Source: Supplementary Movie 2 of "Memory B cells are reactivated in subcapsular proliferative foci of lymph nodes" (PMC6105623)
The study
The authors use intravital two-photon microscopy of the inguinal lymph node in living, anaesthetised mice, with single-cell RNA sequencing, to study where memory B cells (MBCs) are and how they respond to antigen.

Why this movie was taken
It compares resting MBCs with naive B cells in one B cell follicle, 32 days after a single immunisation with HEL-OVA (hen egg lysozyme joined to an ovalbumin peptide), with no second immunisation. Both cell types carry the SWHEL receptor against HEL. Red: MBCs expressing tdTomato. Green: naive B cells transferred 24 h before imaging. Pink: subcapsular sinus macrophages labelled by injected anti-CD169 antibody. Blue: second harmonic generation (SHG), used elsewhere in the paper to show the capsule. One panel, a maximum intensity projection of 300 × 300 × 48 µm. The fluorescence is shown first; a later part shows computed tracks (red lines MBC, green lines naive) and a rendered pink CD169+ surface. Stacks were typically taken every 30 s for about 30 min. Clock h:mm:ss; it reads 0:00:00 in both the first and last frames. Scale bar 50 µm.

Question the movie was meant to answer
Where are MBCs and naive B cells in the imaged volume, and how does each move relative to CD169+ macrophages?

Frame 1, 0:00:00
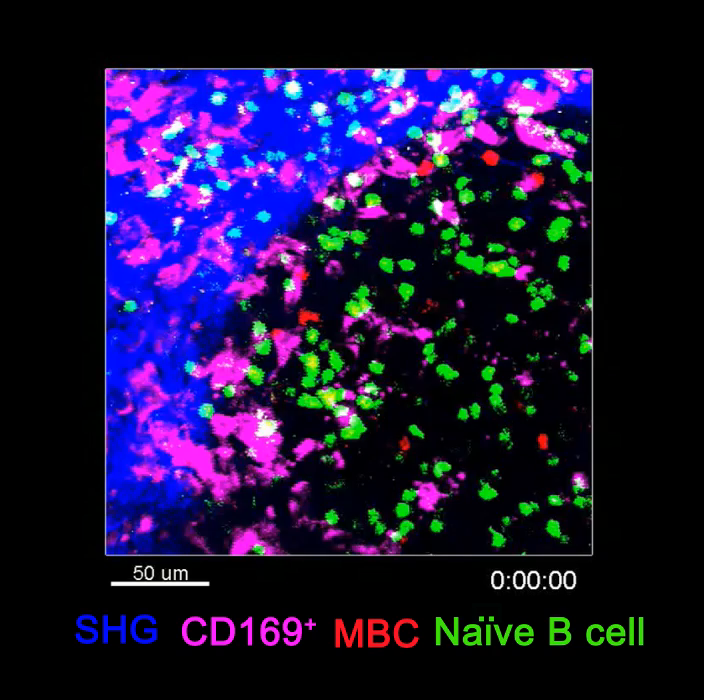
This is the outer edge of a B cell follicle in a living lymph node, where lymph arrives beneath the collagen capsule. Subcapsular sinus macrophages line this border; in other work they capture lymph-borne antigen and relay it to the B cells just beneath (PMC6413714), while naive B cells enter from blood and crawl through the follicle in search of it. Both B cell populations here began with the same HEL receptor, so the comparison asks whether antigen experience changes where a B cell waits and how it moves, without a fresh antigen dose.

The follicle is at rest, 32 days after immunisation. CD169+ macrophages form a broken, irregular band along the SHG-rich capsule and beneath it, with some CD169+ signal scattered over the follicle. Naive B cells are numerous and spread from this border into the interior, so they have settled throughout the volume within a day of transfer. About nine MBCs stand out, and about six sit beside the macrophage band or a CD169+ patch, with the others farther from it. Nine is a minimum, because MBCs overlying the SHG would look almost like CD169+ signal. That hints at a bias toward the antigen entry site, but the sample is small, and overlap in a projection does not prove contact. Naive cells seen over the capsule are probably in follicle beneath it. Motility cannot yet be judged.

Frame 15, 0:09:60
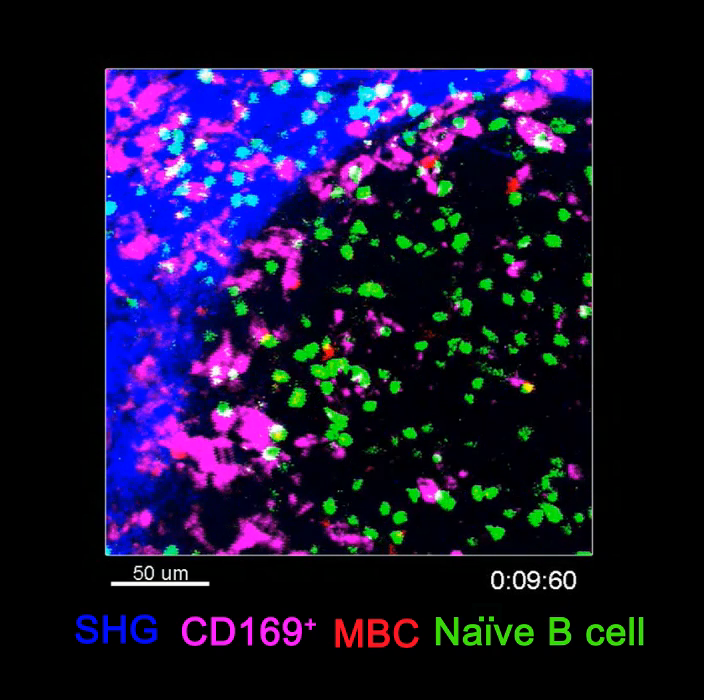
Over ten minutes the two populations use the follicle differently: naive B cells keep circulating through it, whereas several MBCs linger beside CD169+ macrophages and others relocate. The naive cells have rearranged almost everywhere. Their early chain in the upper follicle has dispersed, while the crowd near the lower macrophages persists, probably with members exchanging. This looks like steady antigen search.

The fastest MBC is far from the band: it crawls about 45 µm nearly straight in the first six and a half minutes, then stops among naive cells, where a second MBC signal is also present. Another MBC far from the band holds within a few micrometres for about six minutes before its signal fades, most likely by leaving the imaged depth. At the upper border one MBC stays within a few micrometres of its start, and one on the next macrophage down ends near where it began, though CD169+ signal hides it for minutes. Two neighbours converge on a small CD169+ patch, where only one remains distinct. Another MBC stretches and crawls roughly 20 µm along CD169+ material to the naive crowd.

The whole field, macrophages included, slides about 3 µm, so the longer runs are real crawling but the smallest shifts may not be. Adhesion or local chemoattractants could hold MBCs near macrophages, though neither is measured.

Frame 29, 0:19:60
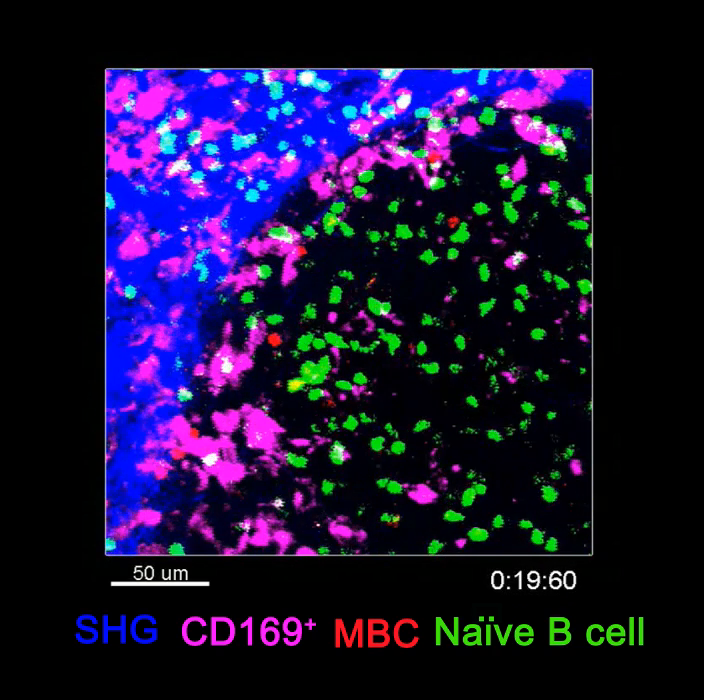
The MBCs are not anchored to the macrophages. They patrol around them, and some leave. The MBC at the upper border barely shifts over these ten minutes. Its neighbour on the next macrophage down first rounds up at the tip, then turns back and climbs the macrophage's side by about 15 µm, so it moves while staying local. A third emerges from overlap with a naive cell and remains beside its CD169+ patch, and at about 0:16 a second MBC becomes visible near the lower macrophage mass and crawls roughly 13 µm into it, joining the one already there.

By contrast, the MBC on the small patch detaches and crawls about 35 µm into the follicle, fairly steadily at first, then slowing. Retention therefore looks reversible, perhaps brief adhesion or scanning for residual antigen, though no antigen is imaged. The MBC that had crawled to the naive cell crowd dims at about 0:16 and can no longer be followed with confidence.

Naive cells again reshuffle throughout while the crowd persists, so their search continues without visible arrest at macrophages.

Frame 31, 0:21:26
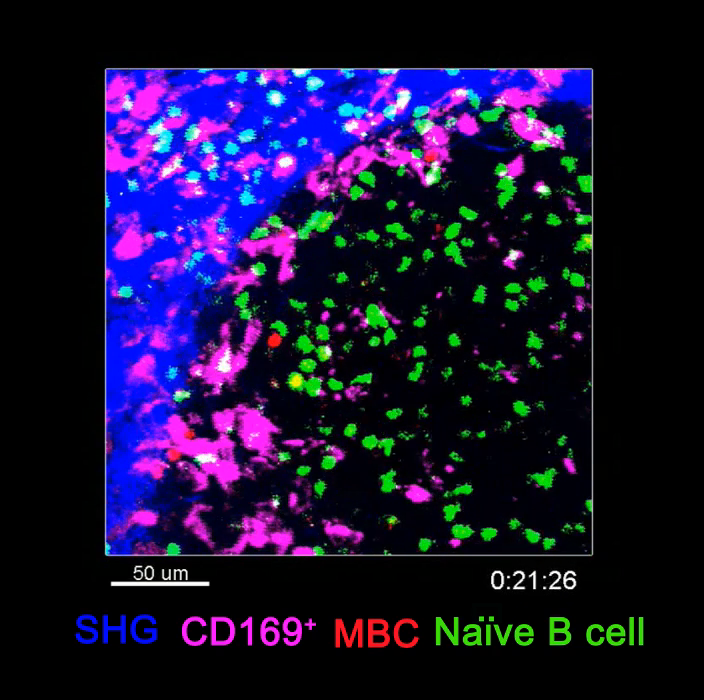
Over these 86 seconds the memory cells show two behaviours: some hold position at the macrophage border while others slip out of view. The MBC at the upper border, the rounded MBC beside its CD169+ patch and the pair in the lower macrophage mass shift by only a few micrometres. Their dwell is long compared with the shuffling naive cells, which fits weak adhesion or confined scanning.

The MBC that had climbed a macrophage is no longer distinct at its side; it may lie over the CD169+ signal or have changed depth. An MBC in the upper follicle moves about 10 µm and dims step by step, probably leaving the imaged volume.

The naive crowd loosens from a fused clump into separate cells but stays in the same place, so its members move against one another without yet showing whether they remain or pass through. One cell there carries both signals and stays put, either an MBC and naive cell overlapping or signal spillover. A naive cell also lingers at CD169+ fragments away from the band, so pausing is not unique to MBCs.

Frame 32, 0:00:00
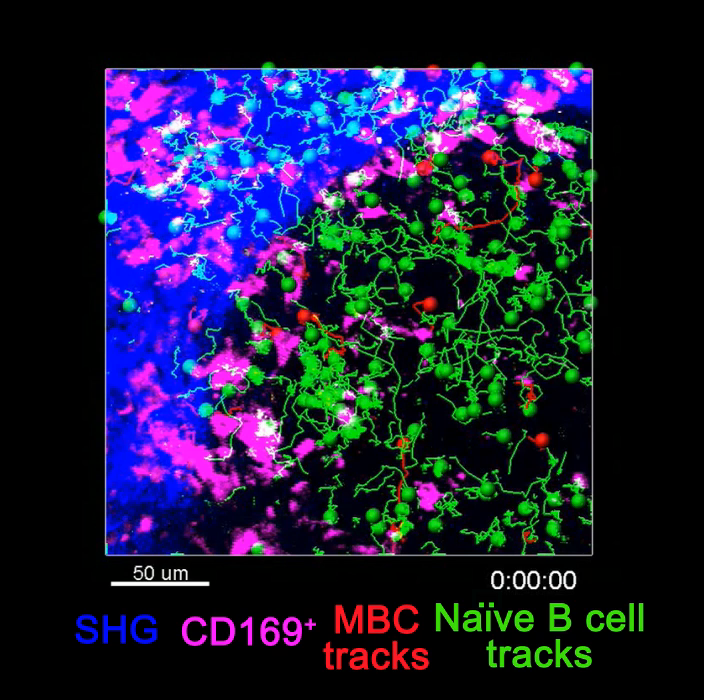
The clock has returned to zero, so no new behaviour follows 0:21:26; the computed tracks now sum up how each population searched. Naive B cells comb almost the whole volume along crooked, frequently turning paths, as expected of random search. At the crowd near the lower macrophages their tracks knot tightly, so many naive cells probably meander there locally, though projection piles paths together.

MBC movement is mixed. Several MBC tracks are short and stay near CD169+ cells. One long arc leaves the upper macrophage border and ends in the follicle interior, apparently the MBC that left the small patch and later dimmed. Another runs nearly straight for about 45 µm through the follicle, well away from the main band. Macrophage association is therefore a tendency, not an anchor, and naive tracks cross CD169+ cells too.

Macrophages lie about 4 µm from their 0:21:26 positions, so the smallest MBC shifts may be tissue drift rather than crawling.

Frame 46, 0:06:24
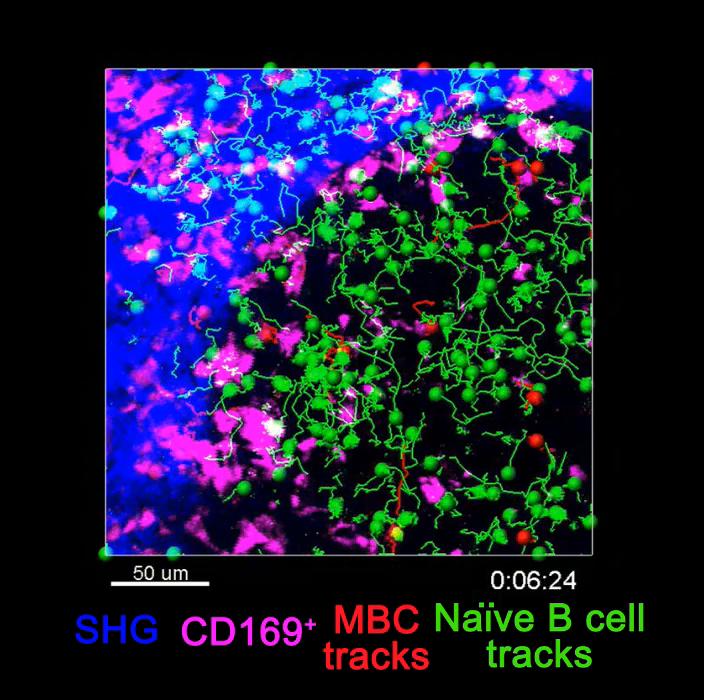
The replay of the first minutes shows MBCs alternating between pausing and directed crawling, rather than forming one stationary population. The fastest MBC takes its straight 45 µm run in these six minutes, at about 7 µm/min, close to the roughly 8 µm/min reported for naive B cells crawling in follicles (PMC9627044), so it moves at ordinary B cell speed and is unusual mainly for its straightness. It ends among naive cells near scattered CD169+ material. Another MBC waits more than a minute, then crawls about 25 µm into the naive crowd and slows. One at the upper border moves about 15 µm to join its neighbour at the small CD169+ patch, where both now resolve as separate cells.

MBCs beside the band and under the capsule barely move, but so does one far from the band without obvious CD169+ signal. Visible macrophage contact is therefore not needed for pausing; intrinsic stop-and-go motility or stromal cues may contribute, although a macrophage just outside the imaged depth cannot be excluded. Naive cells meanwhile keep redistributing throughout the follicle.

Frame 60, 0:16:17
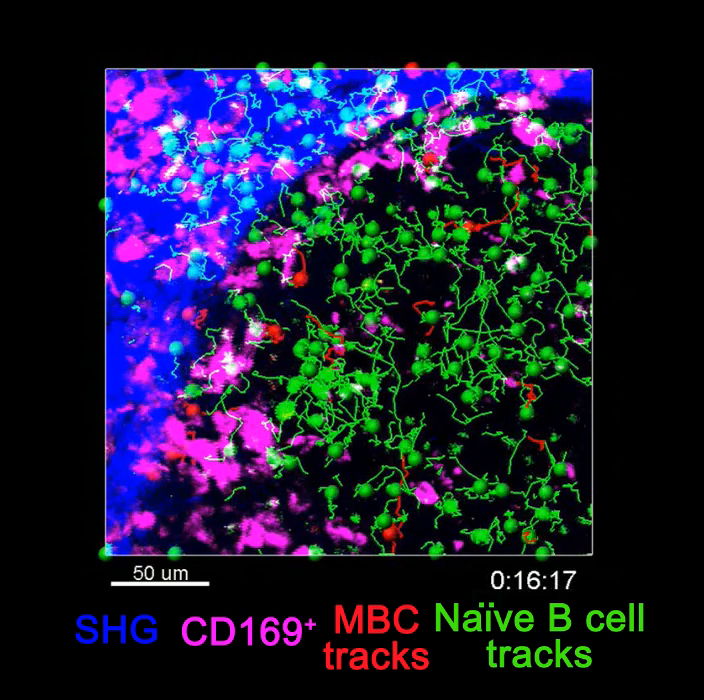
MBCs come and go at the macrophage border while others dwell there, so the association belongs to the population more than to fixed cells. At the upper small CD169+ patch, the pair breaks up: one MBC crawls down the long arc into the follicle, while its neighbour is lost from view. An MBC becomes distinct again at the lower tip of a band macrophage from about 0:10:40, probably the one first seen along that macrophage's side, and two others appear near the lower macrophage mass, either arriving or changing depth.

Other MBCs dwell. One makes a tight knot of turns beside its CD169+ patch, consistent with local scanning, and an MBC remains where the fast runner stopped, though two MBC signals meet there, so its identity is uncertain. The MBC in the naive crowd loops there before its signal disappears. Two MBCs farther from the band also vanish, one within minutes of being detected, so short tracks and brief pauses partly reflect loss from the imaged depth.

Naive cells keep meandering throughout, including alongside macrophages, without general arrest.

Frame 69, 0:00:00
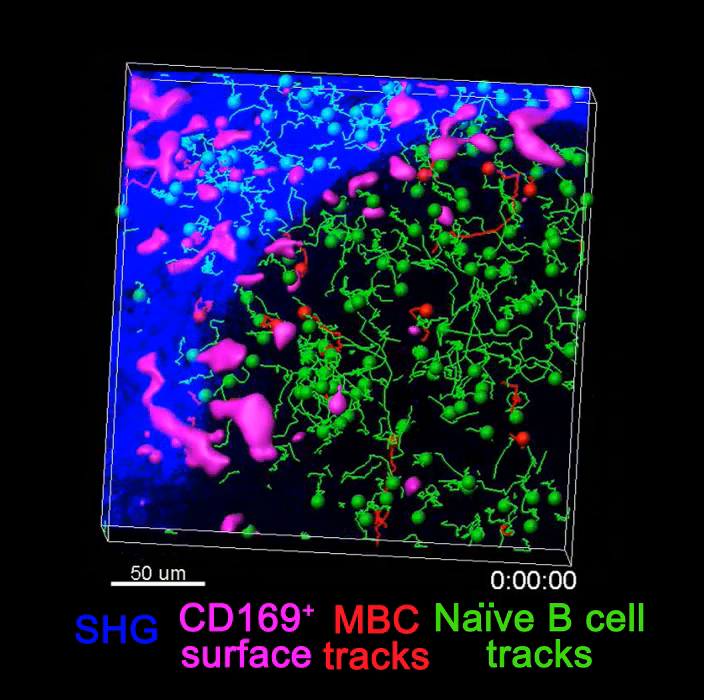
Before the clock resets, MBCs at the border mostly dwell or shift locally while the long-arc cell keeps travelling. Up to 0:21:13, the MBC beside its CD169+ patch stays put, another climbs about 15 µm from the tip of a macrophage back up its side, and one in the lower macrophage mass moves only about 10 µm along it while another sits at that mass's edge. The arc cell crawls about 10 µm further into the follicle before its signal is lost. The capsule MBC, the one looping over the inner edge of the SHG, also disappears, so its dwell has no visible end.

The tilted, rendered view is the starting moment again, not a later state. Several MBCs begin beside CD169+ surfaces, especially at the upper border, but one far from the band has none nearby. The capsule MBC appears roughly 20 µm from the nearest large surface, so its pause need not reflect macrophage contact. The rendering drops faint CD169+ fragments, and these may include fine macrophage processes, so apparent gaps are uncertain too. Naive tracks still fill the follicle, as expected of widespread search.

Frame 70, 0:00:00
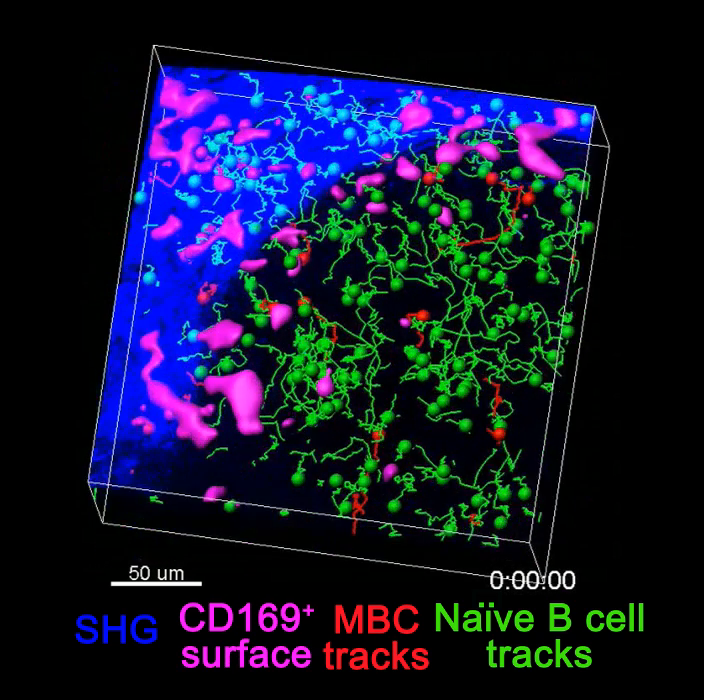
No cell has moved here: the clock is still at zero and the same starting moment is being tilted further, so the new information is depth. Depth helps separate MBCs truly near macrophages from those that only overlap in projection.

At the upper border and at the CD169+ patch where one MBC track forms a tight knot, MBC and macrophage keep nearly the same offset as the view turns. They therefore probably lie within about 10 µm in depth, strengthening the case for local scanning there, although contact or adhesion is still unproven.

The MBC in mid-follicle shifts clearly against the CD169+ fragment beside it in the flat view, implying tens of micrometres between them in depth. Such flat-view neighbours should not count as macrophage-associated. Another MBC far from the band likewise slides toward a naive cell in projection, so their apparent meeting is not one.

Naive tracks still thread the whole follicle, supporting widespread search rather than confinement to the border.

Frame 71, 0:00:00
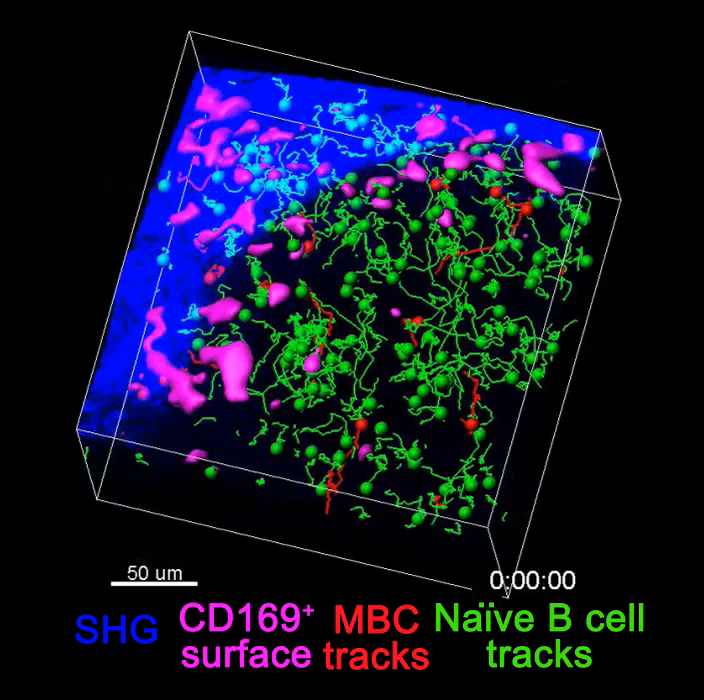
No cell moves here, since the clock stays at zero; the steeper tilt mainly tests which MBC routes truly follow CD169+ cells. At the lower macrophage mass, an MBC track that was mostly hidden now reappears below the large lobed cell, so this MBC travelled on the follicle side of the macrophages, probably at some distance beneath rather than along their surface. The tight knot and the MBCs at the upper border again keep their offsets, while the mid-follicle MBC shifts further against its fragment, supporting their separation in depth.

The path of the MBC that entered the naive crowd ended short of a CD169+ fragment in the flatter view but now appears to reach it. This change means the two differ in depth by tens of micrometres, so the approach is an effect of projection and not a macrophage encounter. The capsule MBC still loops apart from any large macrophage surface, so local dwelling does not need one. MBC paths farther from the band remain extended, and naive tracks fill the follicle, including around macrophages: association is partial, and proximity alone cannot show what retains a cell.

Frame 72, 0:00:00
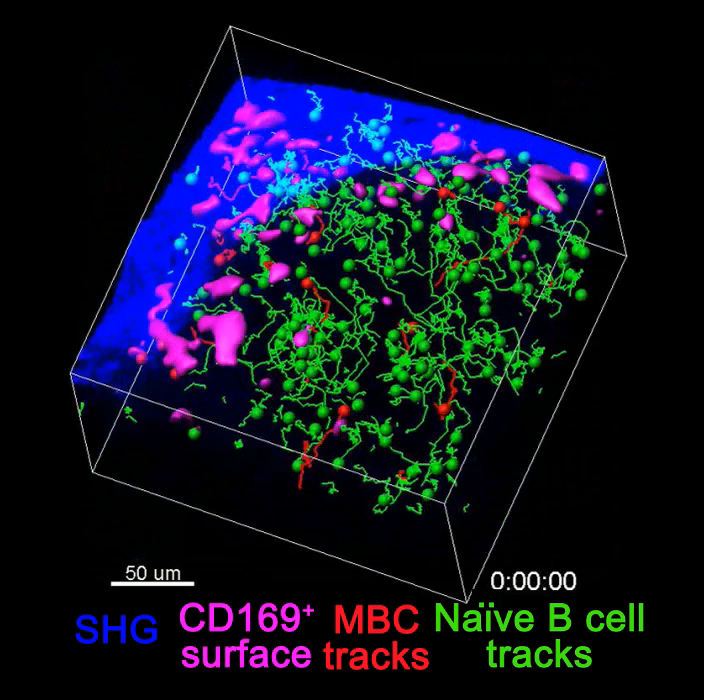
No cell has moved, because the clock is still at zero, but the steeper tilt reveals MBCs and routes that macrophages had hidden. Two MBCs now stand out at the edges of the lower macrophage mass, staying close to it as the view turns, so at least part of this population probably does start beside those cells. A short, looping MBC path also emerges just below the tip of a band macrophage, consistent with local patrol there. The capsule MBC still keeps a gap of roughly 20 µm from the nearest large macrophage, so proximity is not universal.

The MBC that later entered the naive crowd separates from a naive cell that had covered it, so their overlap was not evidence of contact. The mid-follicle MBC again shifts against its CD169+ fragment.

The naive crowd keeps a compact outline as the view turns, which makes local meandering likelier than piled-up projection, while its CD169+ fragment slides across it. The fragment therefore sits above most of the crowd, level with the macrophage sheet, and not at its centre. Shared stromal or chemokine cues might hold naive cells and MBCs there, but none is imaged.

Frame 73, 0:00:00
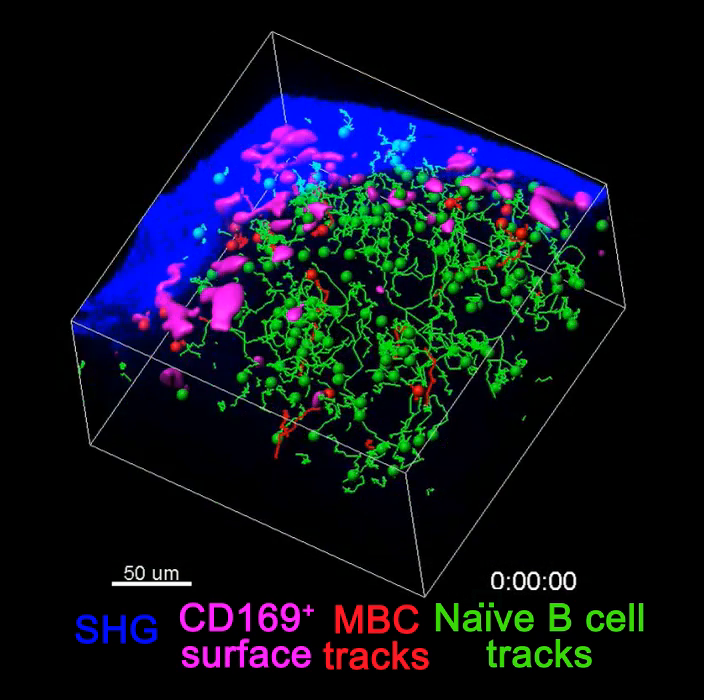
No cell moves, as the clock is still at zero, but this oblique view places more MBCs just beneath the border. One stands out below the tip of a band macrophage, where only its looping path had shown, and another emerges beside the nearby CD169+ patch. At the lower macrophage mass, an MBC slides out from beneath its edge, so it probably sits deeper, on the follicle side, within reach of antigen passed inward.

The flat views therefore hide part of the border population: where MBC signal overlaps SHG it resembles the CD169+ rendering, and at least one thin path there looks like an MBC track.

Naive cells grouped over the capsule now separate from it, supporting their place in the follicle beneath. Their crowd farther in lies mostly below its CD169+ fragment, while the mid-follicle MBC shifts further against its own fragment. MBC enrichment near macrophages looks stronger, but naive cells share this border and contact remains unproven.

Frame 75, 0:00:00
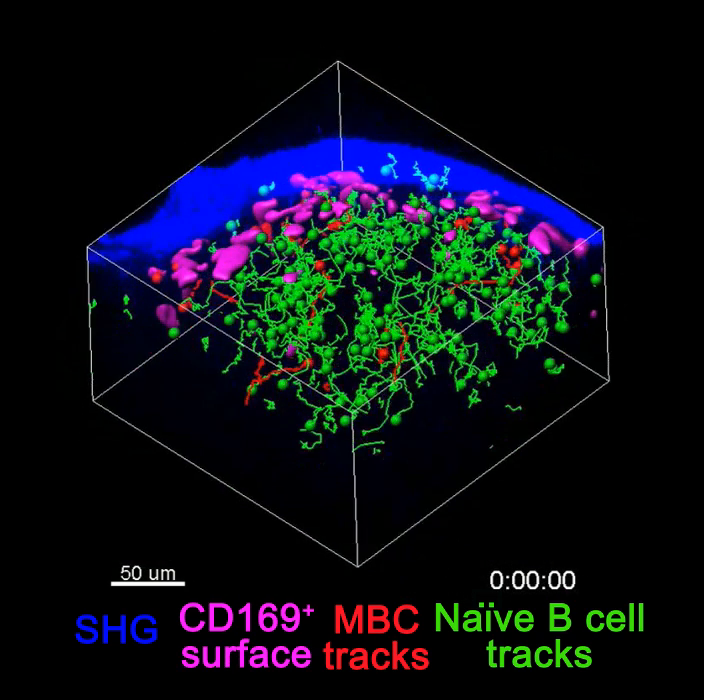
No cell moves, as the clock is still at zero, but this strongly tilted view, nearly 50° from face-on, shows the follicle's layers: SHG-rich capsule, a curved sheet of CD169+ macrophages, and B cells packed beneath. Many MBCs lie within or just below that sheet, where macrophages could pass antigen inward; naive B cells share this zone but continue much deeper. A roughly 20 µm MBC path emerges from behind a large macrophage and runs on its follicle side, so this cell moved below the sheet. The long arc likewise leaves the border cluster and dives, reaching roughly 40 µm deeper by its end.

The curved sheet also changes how the follicle's centre reads. Several CD169+ fragments that looked interior lie level with the sheet, at the top of the imaged volume, so they are probably part of it. The fast-running MBC and the fragment near it appear about 15 µm apart here but nearly 30 µm apart in the flat view, so they were never close. Another MBC far from the band separates from a long track, which probably belongs to a cell detected later.

A few naive cells still overlap the SHG, so I cannot place all of them in the follicle beneath.

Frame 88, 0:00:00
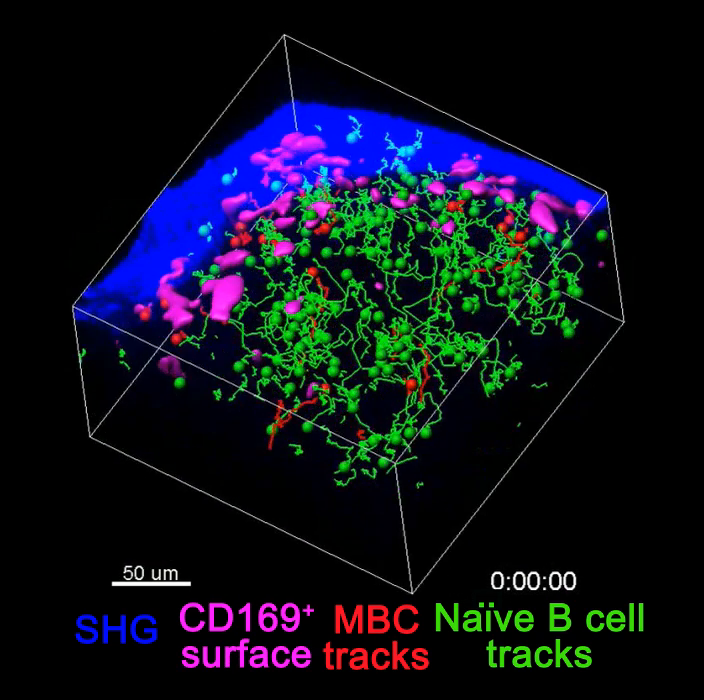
No cell moves, as the clock is still at zero, but passing through the steepest view, still somewhat oblique, and back tests how well the memory cells match the macrophage layer. In that view the CD169+ cells line up as a thin curved sheet just under the SHG, as expected for the sinus floor. Many MBCs lie at the sheet or on its follicle side throughout: the tight knot beneath its patch, the cluster at one end of the band and those beside the lower macrophage mass. Others, including the mid-follicle MBC and the fast runner, lie tens of micrometres deeper. This supports a real bias toward the sheet, where antigen could be relayed inward, though contact remains unproven.

The runner again looks only about 8 µm from a CD169+ fragment, but it looked twice as far in the previous view and nearly 30 µm away face-on, so this nearness is projection.

The naive cells over the SHG drop to its inner edge in this view, so most probably lie beneath the capsule, but some still appear on the capsular side of the macrophages. I therefore cannot assign them to follicle; sinus is possible. Other naive tracks extend far deeper.

